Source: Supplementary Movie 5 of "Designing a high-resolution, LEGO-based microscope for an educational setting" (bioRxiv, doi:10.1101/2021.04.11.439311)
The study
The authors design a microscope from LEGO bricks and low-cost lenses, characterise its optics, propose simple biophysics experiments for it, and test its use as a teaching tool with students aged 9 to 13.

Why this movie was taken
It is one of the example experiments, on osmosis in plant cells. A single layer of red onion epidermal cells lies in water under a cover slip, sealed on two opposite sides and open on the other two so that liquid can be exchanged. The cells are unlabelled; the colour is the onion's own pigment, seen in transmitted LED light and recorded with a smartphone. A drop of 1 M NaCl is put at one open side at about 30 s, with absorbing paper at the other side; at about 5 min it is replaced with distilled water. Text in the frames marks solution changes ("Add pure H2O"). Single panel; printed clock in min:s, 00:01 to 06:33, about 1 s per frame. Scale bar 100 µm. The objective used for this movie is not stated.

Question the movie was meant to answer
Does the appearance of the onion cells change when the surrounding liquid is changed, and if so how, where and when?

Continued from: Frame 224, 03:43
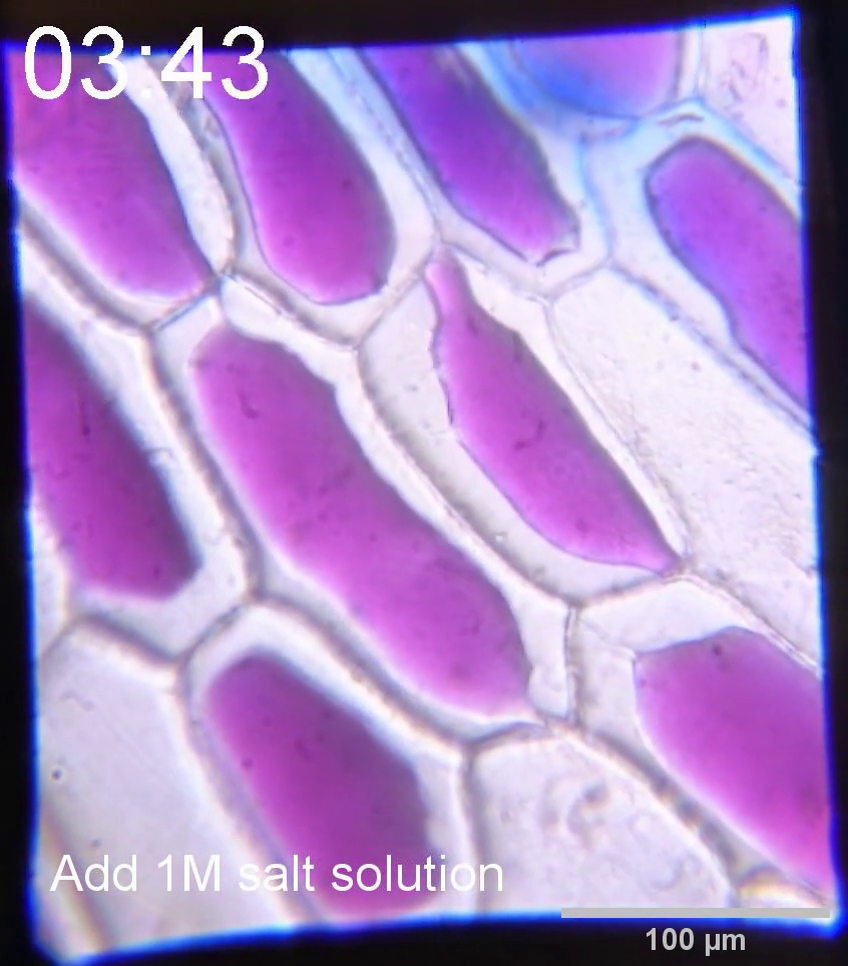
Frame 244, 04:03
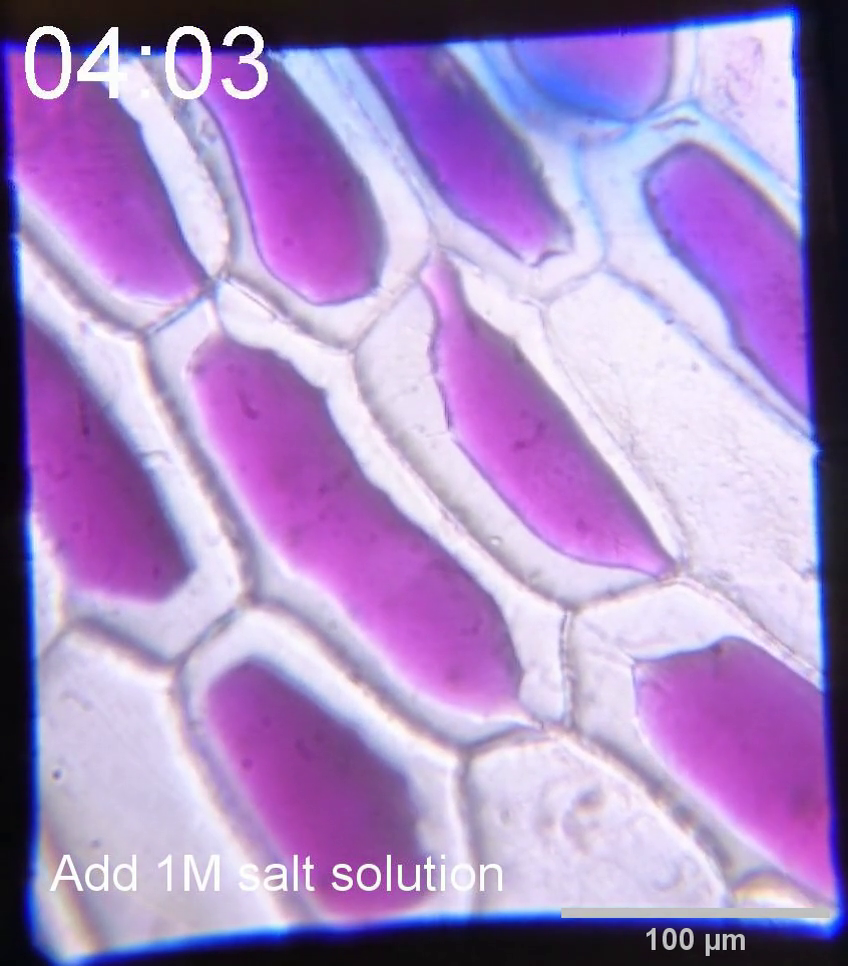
The protoplasts are still losing water, but more slowly: measured against their walls, several edges retreat by only about 1 to 3 µm in 20 s. The cell above the long central one and the cell at the lower side of the sheet draw in most visibly, while the end of the strongly pigmented cell moves little beyond the roughly 2 µm drift that carries the whole sheet. Concentrating sap is probably nearing osmotic balance with the salt, although incomplete exchange under the cover slip could also set this pace.

Shape now changes more than size. The scalloped edge on the long central protoplast becomes more marked, and small waves appear along the gap-facing side of the upper pigmented neighbour. Uneven adhesion or a resisting cortical layer remains the likely cause, now in more than one cell.

The small central protoplast keeps both tips at their corners. With the gaps still colourless, the tonoplasts show no sign of leaking anthocyanin.

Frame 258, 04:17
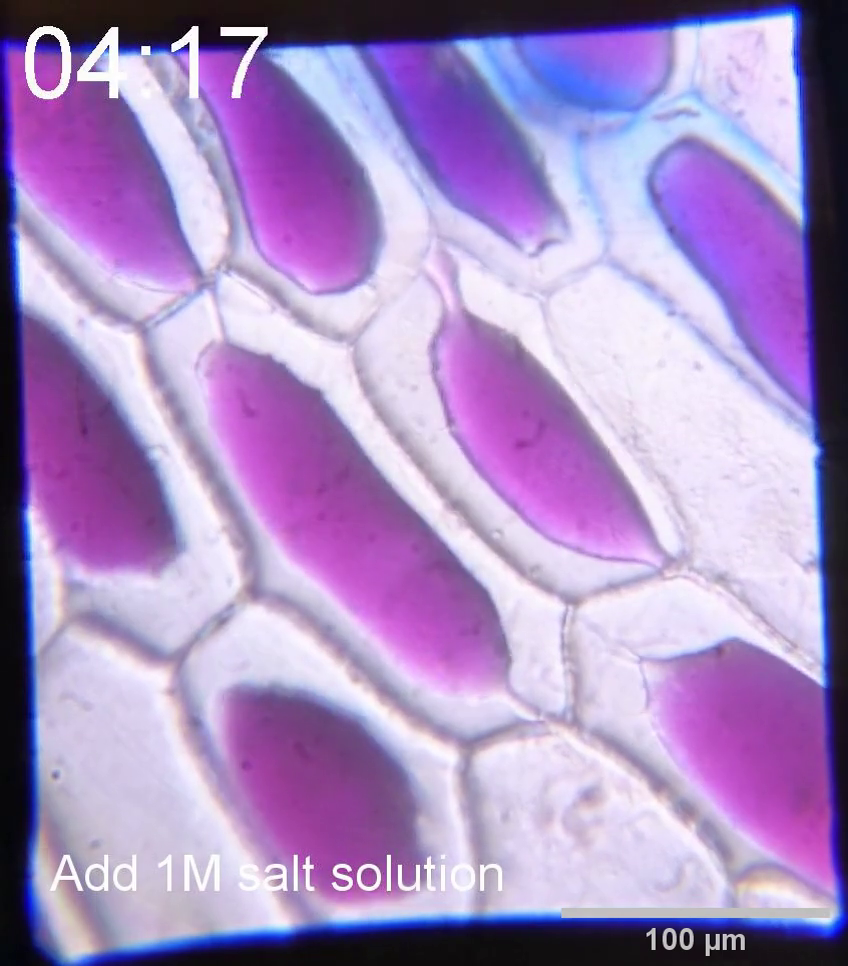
The protoplasts go from near standstill to rapid retraction, one cell after another. Until about 04:13 their visible areas fall by only a few per cent. The cell below the strongly pigmented one then starts to pull in from about 04:14, and the strongly pigmented and long central ones follow by 04:16 to 04:17. Ends in the first two retreat roughly 10 µm by 04:17, while the pigmented cells above have barely started and wall junctions shift only 1 to 2 µm. Such a staggered start would fit stronger salt reaching the cells in turn, or attachments to the wall yielding one by one. A change in playback speed is also possible, so the clock may not give a true rate.

Much of this is shape as well as volume. The long central protoplast shortens by about 16 µm in 2 s at nearly constant width, and part of its scalloped side smooths as adhesions there probably release. The small central one rounds its body, leaving a thin, pale upper neck to the corner. Fine strands extend from the long protoplast's ends toward the wall, probably membrane-bound tethers. The gaps stay colourless, so the tonoplasts still appear to hold their anthocyanin.

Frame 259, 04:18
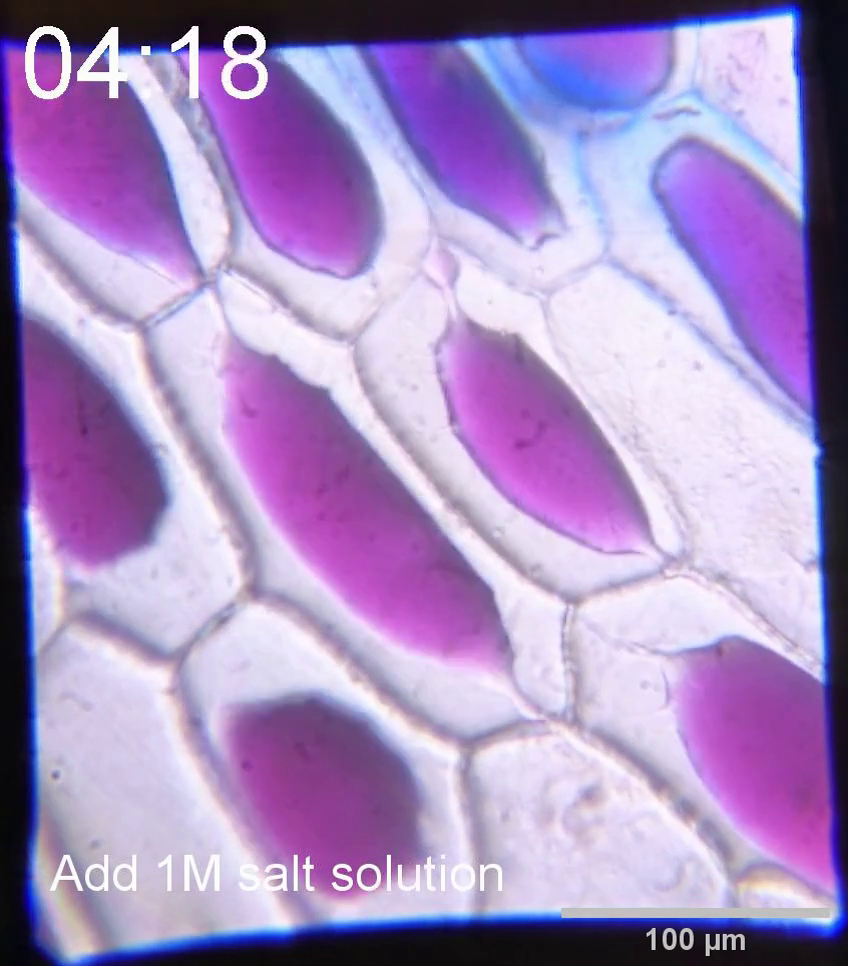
The protoplasts keep drawing in their ends quickly, and the upper cells now join. In one clock second the ends of the strongly pigmented, long central and upper neighbouring cells move roughly 3 to 9 µm further in, while the wall junctions hardly move. The visible areas of the two central protoplasts fall by about 8%. Their lengths drop by more than 10 µm as their widths stay almost the same, so tapered ends are being pulled into the body. That mixes shape change with water loss, and the step gives no reliable rate of either. It continues the retreat of the previous two seconds, so a missing stretch of recording is not needed to explain it, though faster playback remains possible.

Attachments now shape the ends more strongly. The long protoplast's upper end tapers toward its tether, and its edge there is still scalloped, so adhesion had not been fully released. The small central protoplast's neck has thinned to leave a pigmented bead near the corner, perhaps a subprotoplast pinching off, though a fine connection may remain. Its lower tip has drawn back several micrometres, apparently still tethered.

The gaps remain colourless, so the tonoplasts still appear to hold their anthocyanin.

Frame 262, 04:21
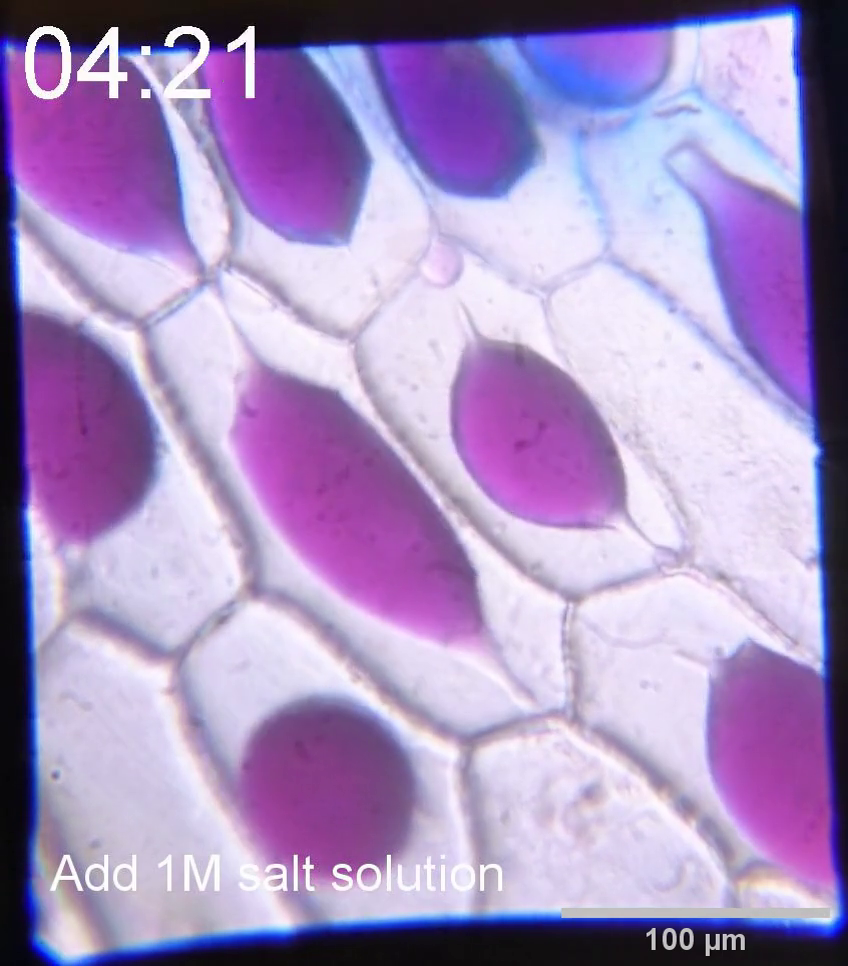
The protoplasts are mainly rounding up as their wall attachments give way. The long one shortens by about 25 µm and the small central one by about 26 µm while each becomes wider, by about 4 and 8 µm. If their cross-sections are roughly round, their volume has hardly changed in these 3 s, so the large retreat of the ends is mostly recoil toward a compact shape rather than water loss. The deeper pigment fits this too, since light now passes through a thicker body. The retreat spreads from the lower cells to the upper and far-side ones, so local release or an advancing front of salt could set its timing; faster playback cannot be excluded.

The small central protoplast becomes a short oval. Its neck has separated, leaving a round, pale-pigmented body about 16 µm across at the upper corner, probably a sealed subprotoplast, though a fine link cannot be excluded. A second, colourless bead of about 10 µm swells where the lower tip was held. Thin threads still extend from the oval's tips, and the long protoplast trails strands toward its corners; these are probably membrane tethers. The lowest protoplast has rounded, probably after releasing its wall, whereas the upper neighbour's end is angular, suggesting local tethering.

The gaps stay colourless, with no visible leakage.

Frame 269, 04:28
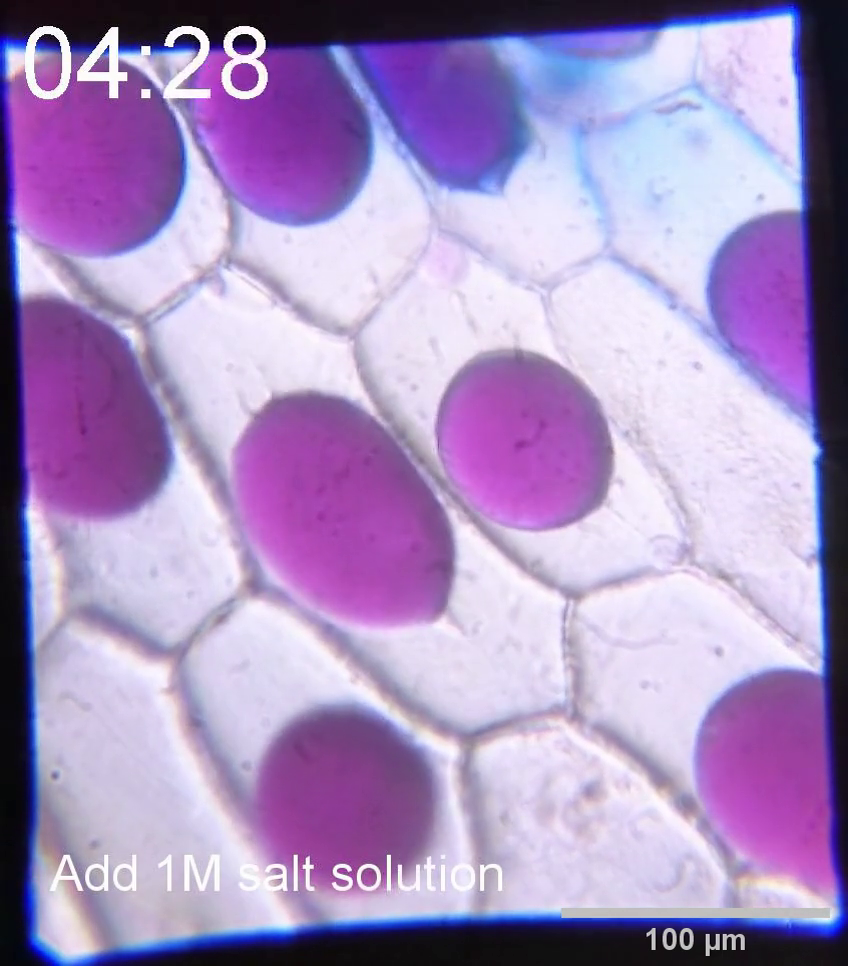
The protoplasts complete the move from concave to convex plasmolysis, the two forms known from other plant cells (PMC4844282), as their last wall attachments give way. The small central one loses its pointed tips by about 04:24 and becomes nearly spherical. Between 04:24 and 04:26, the drawn-out ends of the uppermost coloured cell and the necked cell at the sheet's edge retract. The upper neighbour stays angular until about 04:27, then rounds. Tension in the membrane and cortex probably pulls each freed protoplast toward its smallest surface. The long one shortens by roughly 30 µm and broadens by about 17 µm.

Water movement also appears to reverse. The small protoplast is smallest at about 04:22 to 04:24, the long one at about 04:24, and both outlines then enlarge by 4 to 5% by 04:28. The small one widens without shortening, which rounding alone would not do, so it is probably taking up water already, while the salt caption is still showing. The liquid outside must therefore have started to dilute.

The long protoplast, too, leaves a small rounded body of about 8 µm at the upper corner where its tether was held, so shedding membrane is not peculiar to the small cell. The presumed subprotoplast of the small cell persists, slightly paler and blurrier; the main gaps stay colourless, suggesting intact tonoplasts.

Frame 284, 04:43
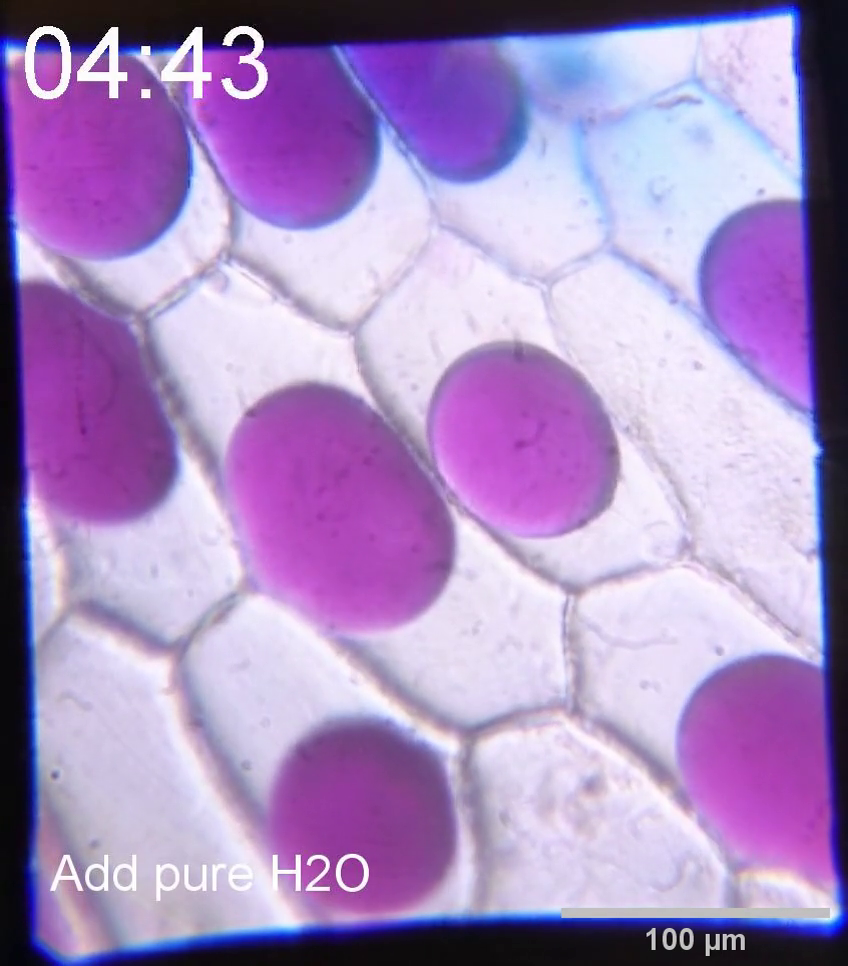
The protoplasts are now clearly taking water back in: deplasmolysis. The water caption appears at 04:30, and over the interval the small central protoplast grows by about 19% in visible area, with roughly 5 to 7 µm added to each diameter, and the long one by about 12%. Several neighbours also advance a few micrometres into their gaps, while the walls shift only slightly. With the salt diluted, the sap is probably the more concentrated side, so water enters. This recovery shows that these membranes still hold solutes; colour dilution is at most slight.

Shape relaxes alongside the swelling: the long protoplast's pointed lower end rounds and its stubs disappear, while the uppermost protoplast's angular end retracts by about 04:36, so that retreat is not water loss. The lowest protoplast slides several micrometres along its cell, apparently unanchored.

The small cell's presumed subprotoplast keeps most of its contrast until about 04:36, then loses nearly half of it by 04:43, leaving a faint, blurred patch. Nearby walls stay comparably sharp and the drop comes as other protoplasts swell, so dilution or leakage through a failing membrane is likelier than defocus, though no burst is visible. The small rounded body left by the long protoplast stays in place.

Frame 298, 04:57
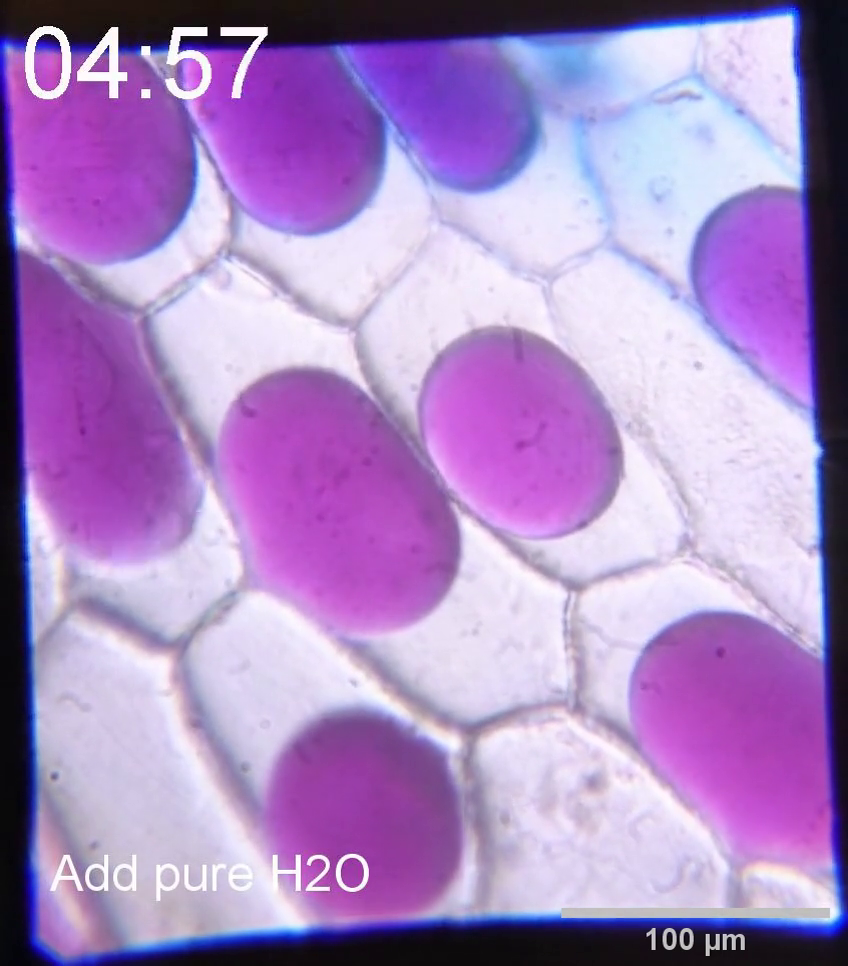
The protoplasts are steadily taking up water, and deplasmolysis is now clear in most coloured cells. The long and small central protoplasts lengthen by about 8 and 7 µm and gain 10 to 13% in visible area while their walls stay put, so this is growth in volume, not just rounding. The long one, already against its side walls, hardly widens; its gain goes to its ends. The protoplast beyond the small cell's lower end advances 15 to 18 µm over a fixed speck, but its far end seems to draw back, so it probably slides as well as swells.

The strongly pigmented cell keeps pace with the others until about 04:53, gaining about 6%. Then, within 3 to 4 s, its pigmented body expands by about 17%, its lower end runs forward by more than 10 µm, and it gains a pale, blurred margin. The other cells show no such jump, so faster playback cannot explain it. Its plasma membrane, probably short of area after shrinking, may have torn and let the vacuole push out. Sudden release from a constraint is possible too, as most pigment remains together.

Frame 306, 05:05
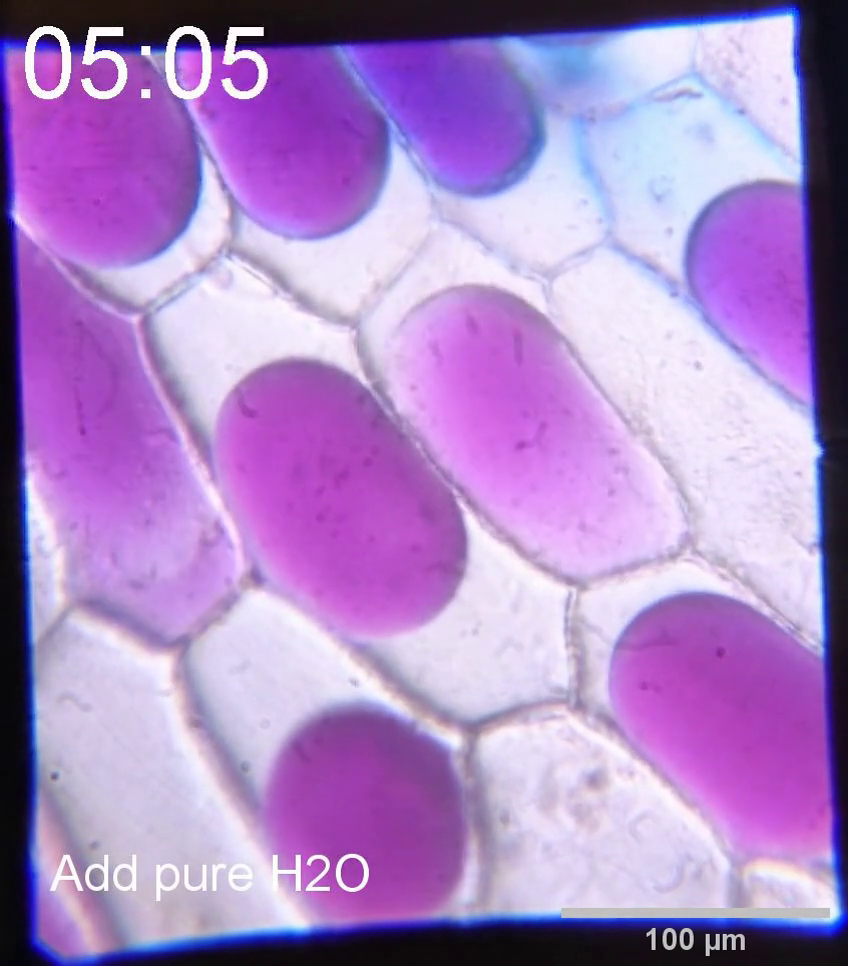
The deplasmolysing tissue now splits in two: most protoplasts keep swelling smoothly, while two cells seem to be failing. In the small central cell, slow growth ends at about 05:01, when sap at its lower end pales inside a thin outline. Within about 4 s the pigmented body lengthens by roughly 30 to 40 µm, reaches the lower wall and turns paler, deepest in its core.

Water flow through intact membranes had added only a few micrometres in a similar time, so the plasma membrane, perhaps the tonoplast too, has probably torn. One possible cause is that membrane area lost during plasmolysis is not restored fast enough when water rushes back; nothing here reports membrane area. The smooth upper edge means that some boundary, possibly the tonoplast, may persist.

The strongly pigmented cell's colour now spreads to its lower corners as a gradient, past a faint curved edge. That favours rupture and escaping anthocyanin over the sudden release considered at 04:57. The long central protoplast grows only about 5 µm and stays sharp-edged, so it is still intact.

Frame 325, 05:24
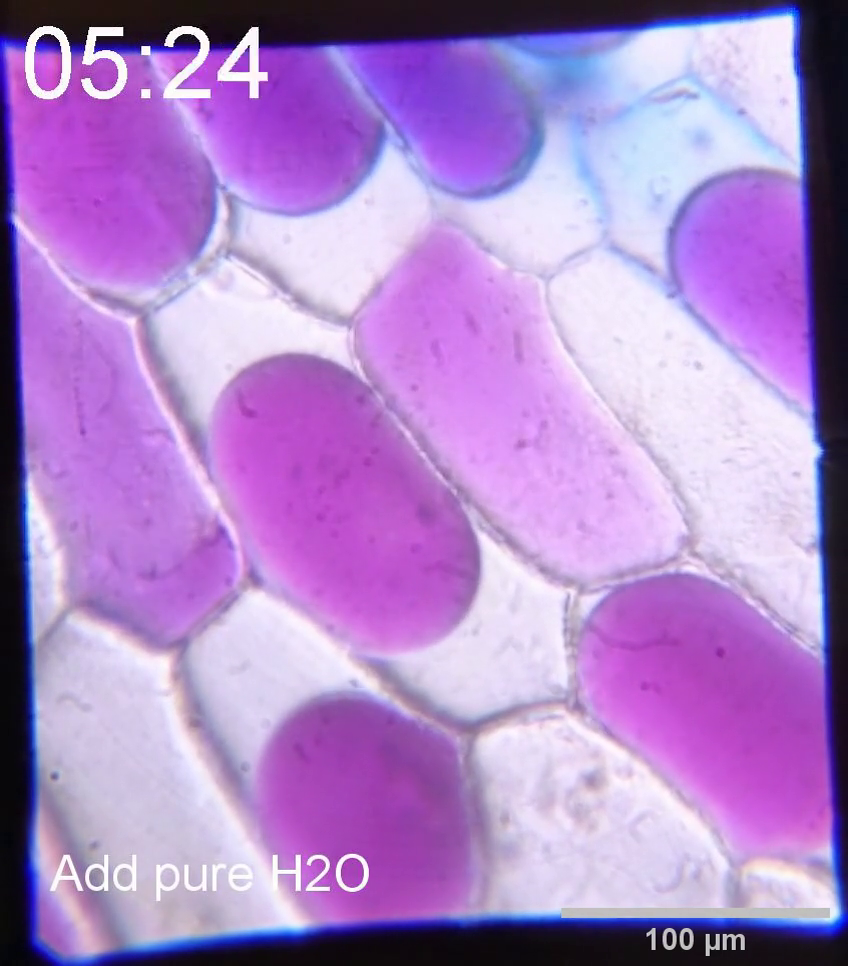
Two cells have now lost the compartment that held their pigment, while the others keep swelling inside intact membranes. In the small central cell, the smooth upper boundary disappears by about 05:06 and pale pigment fills it wall to wall, evening out over the next seconds and then barely changing. That jump after slow growth fits plasma membrane and tonoplast failure, so the boundary I thought might persist did not. The neighbours' gaps stay colourless: the walls, or membrane remnants, probably slow anthocyanin escape.

In the strongly pigmented cell the gradient evens out. A darker patch forms behind the curved edge in one corner by 05:08, then fades somewhat, perhaps residual cytoplasm stained by released anthocyanin.

The long central protoplast lengthens by about 11 µm and stays sharp-edged; the uppermost-left and lower-right protoplasts advance about 8 to 11 µm, nearly reaching their walls. The protoplast between the two upper coloured cells instead retreats about 9 µm at its visible end, probably sliding, since its far end is hidden.

